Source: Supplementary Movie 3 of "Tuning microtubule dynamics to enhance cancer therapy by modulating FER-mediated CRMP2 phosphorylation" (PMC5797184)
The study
The authors ask whether CRMP2 affects microtubule assembly and bundling, whether phosphorylation by FER changes this, and whether the pathway matters for the response of ovarian cancer cells to paclitaxel.

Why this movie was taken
It is one of three cell-free movies of single microtubules: tubulin alone (Movie 1), with CRMP2 (Movie 2) and with pCRMP2, meaning recombinant CRMP2 phosphorylated by FER (this one). Tubulin was purified from pig brain. Rhodamine-labelled GMPCPP-stabilised microtubules (10% labelled) were held in a flow cell coated with anti-α-tubulin antibody; then 7.5 µM rhodamine-tubulin (50% labelled), GTP and 400 nM pCRMP2 were added. Greyscale shows rhodamine fluorescence, so tubulin; pCRMP2 itself is not labelled. Imaging was by TIRF, which lights only a thin layer at the glass, with a 150× objective, started immediately. The methods state one image every 5 s for 5 min; this file has 46 frames, no clock and no scale bar, so its exact time span is unsure. Single small field.

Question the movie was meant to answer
Do individual microtubules change in length over time in the presence of pCRMP2, and if so how fast?

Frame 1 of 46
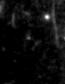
This is a cell-free system in which purified brain αβ-tubulin, GTP and FER-phosphorylated CRMP2 meet microtubules tethered to glass by antibody. GTP-tubulin dimers add to microtubule ends, usually faster at the plus end. Hydrolysis after incorporation leaves a less stable GDP lattice, protected by a GTP-tubulin cap whose loss lets the end shrink. The GMPCPP-stabilised seeds barely hydrolyse their nucleotide, so they should persist while any new GTP-grown lattice stays dynamic. In other work, CRMP2 binds tubulin dimers and promotes assembly, and phosphorylation by some other kinases weakens that binding. The experiment probes whether pCRMP2 still permits or supports elongation, and how fast; that needs comparison with the tubulin-alone and CRMP2 movies.

At the start, one long, gently bent microtubule lies along one side of the field, with one end visible and the other running out of view. Three short filaments, probably seeds with little or no new lattice, are already present: an upright one, an oblique one between it and the intense spot beside the long microtubule, and a fainter central one between a smaller spot and the long microtubule. No brighter segment separates 50%-labelled new lattice from 10%-labelled seed, nor is polarity evident. Both spots are probably tubulin aggregates. Beyond the long microtubule's visible end, the close-up shows only diffuse, patchy fluorescence and no clear filament, so this end provides a baseline for detecting growth or shortening.

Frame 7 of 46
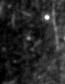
The long microtubule keeps its visible lattice and probably adds a little tubulin at its free end. That end creeps forward by a few percent of the visible length, in small steps in the same direction, with no abrupt retreat. This fits slow net addition of GTP-tubulin with the protective cap intact, so pCRMP2 at least does not appear to block elongation. The advance is close to the blur of the tip, though, and rising background could make a faint tip easier to see, so the evidence is weak and the end's polarity remains unknown.

The three short filaments become clearer but stay in place without convincing lengthening, as expected of tethered seeds or slow-growing microtubules. The diffuse rise beyond the long microtubule's end forms no continuous filament. It probably reflects labelled tubulin entering or sticking within the TIRF layer, or an illumination or focus change, rather than polymerisation.

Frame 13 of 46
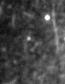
Tubulin assembly with pCRMP2 present is now visible on two microtubules. The long microtubule's free end keeps advancing at a slow, nearly constant pace and has now added almost a tenth of the visible length, more than tip blur would explain. Steady addition of GTP-tubulin behind an intact cap is the simplest reading.

The oblique short microtubule grows at its end facing the bright aggregate, gaining roughly a quarter of its length, while its other end does not extend. One-sided tubulin addition could explain this; a pivot of a loosely held filament is less likely because the opposite end holds. The upright short filament keeps its length, consistent with a stable seed.

The central filament's end nearer the long microtubule had crept forward slightly, then drops back by about the same small amount in the last frame. That looks like a short catastrophe of the newly added stretch back toward the seed, but one frame and a loss close to the blur leave it tentative.

Diffuse fluorescence keeps rising, probably from unassembled tubulin in or on the surface layer, lowering contrast at the tips.

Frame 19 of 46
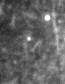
Tubulin keeps assembling at two ends with pCRMP2 present. The oblique short microtubule's end facing the bright aggregate moves outward in small steps, with no clear retreat, adding about another quarter, so the filament is now roughly twice its starting length. Its opposite end stays nearly fixed, which argues against sliding or pivoting and favours GTP-tubulin adding at one end behind a maintained cap. The faint tip still makes the amount uncertain.

The long microtubule's free end also continues outward, more slowly, and now lies a little over a tenth of the visible length beyond where it began. The two ends differ in rate, perhaps through polarity.

The central filament stays at its shortened length for several frames and then creeps outward again. A loss that lasts and is regained slowly fits a small catastrophe followed by regrowth from a stable seed, better than a one-frame flicker, though the change is still small. The upright filament shows no clear lengthening. A compact spot that appears beside the long microtubule and stays is probably a tubulin aggregate landing on the glass. Whether pCRMP2 changes the growth rate requires the companion movies.

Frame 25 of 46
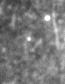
The long microtubule undergoes what is very probably a catastrophe. Its terminal stretch, a little over a tenth of the visible length, disappears in one frame step right after frame 19, and the new end then holds. The lost stretch matches what this end had added since the start, and the end stops close to its starting position. This is the behaviour expected when the GTP cap is lost, the new GDP lattice peels off and shortening halts at stable GMPCPP lattice. Other filaments keep their contrast across that step, so a focus change is unlikely. In other work, GDP extensions on such seeds shorten at about 0.5 µm/s (PMC3260198), fast enough to empty a short extension within one frame interval. With pCRMP2 present, dynamic instability is therefore not abolished.

The oblique short microtubule stops growing at its aggregate-facing end and keeps most of what it gained; its other end draws back slightly, near the limit of what can be resolved. The central filament advances a little farther toward the long microtubule and its body brightens, as expected if more heavily labelled tubulin is being added or if it lies closer to the glass. The upright filament shows no clear lengthening.

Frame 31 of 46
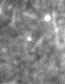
Tubulin assembly now shifts to other ends. The central filament, between the smaller aggregate and the long microtubule, enters its fastest growth so far: a thin, faint continuation extends from its end nearer the long microtubule, adding roughly a third to its length, and this end does not fall back. It is the same end that crept forward, lost a little and regrew earlier, which strengthens the case for GTP-tubulin addition at a dynamic end, probably the plus end.

The upright filament, which I had read as a non-growing seed, now also elongates by about a quarter, at its end nearer the oblique filament; the opposite end stays put. It was therefore competent to grow but started late, as seeds often do because starting growth on a blunt, stable end is slow and variable.

The oblique filament's aggregate-facing end remains stalled where it stopped. Its other end, which had drawn back slightly, begins to advance again. The long microtubule's free end shows neither regrowth nor further loss. In other work, regrowth from GMPCPP seeds took a median of about half a minute (PMC3260198), so a pause at a stable seed end is plausible. The diffuse patches remain unassembled-looking.

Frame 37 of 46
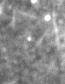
Tubulin assembly is still going on with pCRMP2 present, now most clearly on two short filaments. The oblique one, between the upright filament and the large bright aggregate, lengthens by perhaps a third at the end facing the upright filament, mainly in the second half of the interval, while its aggregate-facing end stays put. This is the opposite end from the one that grew earlier, so the filament has now elongated at both ends, one after the other. Growth is faster here than it was at the other end, so this may be the plus end and the first one the minus end; a second filament overlapping it is also possible. The central one, between the smaller aggregate and the long microtubule, keeps advancing toward the long microtubule at the end that was already growing.

The central filament's opposite end also fades back late, so not all of its advance is necessarily net growth. Minus-end loss, and thus treadmilling, is possible if that end is dynamic lattice, but so is sliding of a loosely held filament, the loss of a separate spot next to its end, or lifting out of the TIRF layer.

The upright filament pauses at its new length, and the long microtubule shows no resolved regrowth or collapse.

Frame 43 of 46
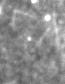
Tubulin keeps assembling on the same two short microtubules, at the ends that were already growing. The filament between the upright one and the large aggregate gains its last stretch within about two frames. Its tip closes the gap to the upright filament's end, then stays there while its other end holds within its flicker. The two meet at a steep angle, so they probably just touch or overlap rather than anneal, and the contact may block further addition.

The filament near the smaller aggregate grows more gradually toward the long microtubule, gaining roughly 15%, then levels off in the last frames. Its opposite end mostly holds, which favours net plus-end growth over the treadmilling or sliding I considered before. A brighter spot now marks its tip, perhaps an end lying closer to the glass or a bound tubulin cluster; it cannot be read as pCRMP2, which is unlabelled.

The long microtubule looks patchier, but its end shows no resolved change.

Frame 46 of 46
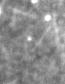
Tubulin assembly is close to stalled on the growing microtubules as the movie ends. The filament near the smaller aggregate stays extended toward the long microtubule, but its tip fades and wavers within the blur, so further gain or loss is not resolved. The bright spot at its tip does not persist, which argues against a stable tubulin cluster there. The filament that met the upright one stays in contact, with no resolved gain or loss.

The upright filament fades along most of its length only in the last frame. The aggregates stay as sharp as before, so the whole field has not lost focus. Catastrophe would remove new lattice from an end and spare the stable seed, so fading of the whole filament fits local lifting from the TIRF layer better, and no later frame can decide. The long microtubule's end is unchanged.

Overall, with pCRMP2 present individual microtubules lengthened in spells at particular ends, on one filament at both ends in turn, and the long microtubule lost its extension in one sudden step. Whether pCRMP2 helps, slows or merely permits growth requires calibrated rates from all three movies.

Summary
In this cell-free system, GTP-tubulin adds to the ends of antibody-tethered microtubules in the presence of FER-phosphorylated CRMP2. Times assume 5 s per frame. Growth is visible early. By frame 19 (1 min 30 s) the long microtubule's free end has advanced steadily by a little over a tenth of its visible length, and the filament between the upright one and the large aggregate has about doubled by growing toward that aggregate. At frame 20 the long microtubule loses its whole gain in one step, very probably a catastrophe back to stable seed lattice, and does not regrow. Growth then moves to other ends. The filament near the smaller aggregate, after a small loss at frame 13 and slow recovery, extends strongly toward the long microtubule from about frame 25. The upright filament lengthens by about a quarter between frames 25 and 31. From about frame 30 the first filament grows from its other end, meets the upright one near frame 40 and ends at roughly three times its starting length. The filament near the smaller aggregate lengthens by at least half, and its far end fades back between frames 31 and 37. The upright filament fades in the last frame, probably by lifting. Rising diffuse fluorescence is probably unassembled tubulin.

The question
Partly answered. Individual microtubules do change length with pCRMP2 present: all four elongate at some point, and one clearly shortens. Compare frames 1, 19 and 20 for the long microtubule and frames 1, 19, 31 and 43 for the short ones. How fast in µm/min is not answered, because there is no scale bar and the timing is uncertain. Relative rates can be read: the long microtubule grows slowest and evenly, the doubled filament's first end slightly faster, and its second end two to three times faster. If the three movies share scale and interval, which is not shown, the slower ends here resemble the main growing end with tubulin alone (Movie 1), and the fastest resembles the single growing filament with CRMP2 (Movie 2). One or two filaments per movie, of unknown polarity, cannot show whether phosphorylation changes the CRMP2 effect.

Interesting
First, the long microtubule grows steadily for about 90 s and then loses just that gain within one frame. Growth, catastrophe and a halt at the seed fit this best, so pCRMP2 does not abolish dynamic instability. Confidence is fairly high, but it is a single clear event; the main growing filaments in Movies 1 and 2 show no comparable collapse. Many microtubules per condition would show whether catastrophe frequency differs.

Second, one filament elongates at both ends at different times: slowly toward the large aggregate, then faster toward the upright filament. This could be independent minus- and plus-end growth, or two overlapping filaments. Confidence is moderate. Polarity-marked seeds and two-colour tubulin would distinguish these.

Third, ends start growing at different times, from the first frames to about frame 25 or later. There is no common lag, which argues against chamber warming or mixing as the sole cause and fits variable starting at stable seed ends. In other work, regrowth from GMPCPP seeds took a median of about 27 s (PMC3260198). Confidence is low to moderate with so few filaments. Pre-warmed chambers, many seeds and kymographs, with and without pCRMP2, would test it.

Fourth, the filament near the smaller aggregate advances at one end while its other end recedes. This could be limited treadmilling or minus-end loss, but a detached spot, pivoting or lifting could look similar. Confidence is low. Speckled lattice or a differently coloured seed would separate subunit loss from movement.

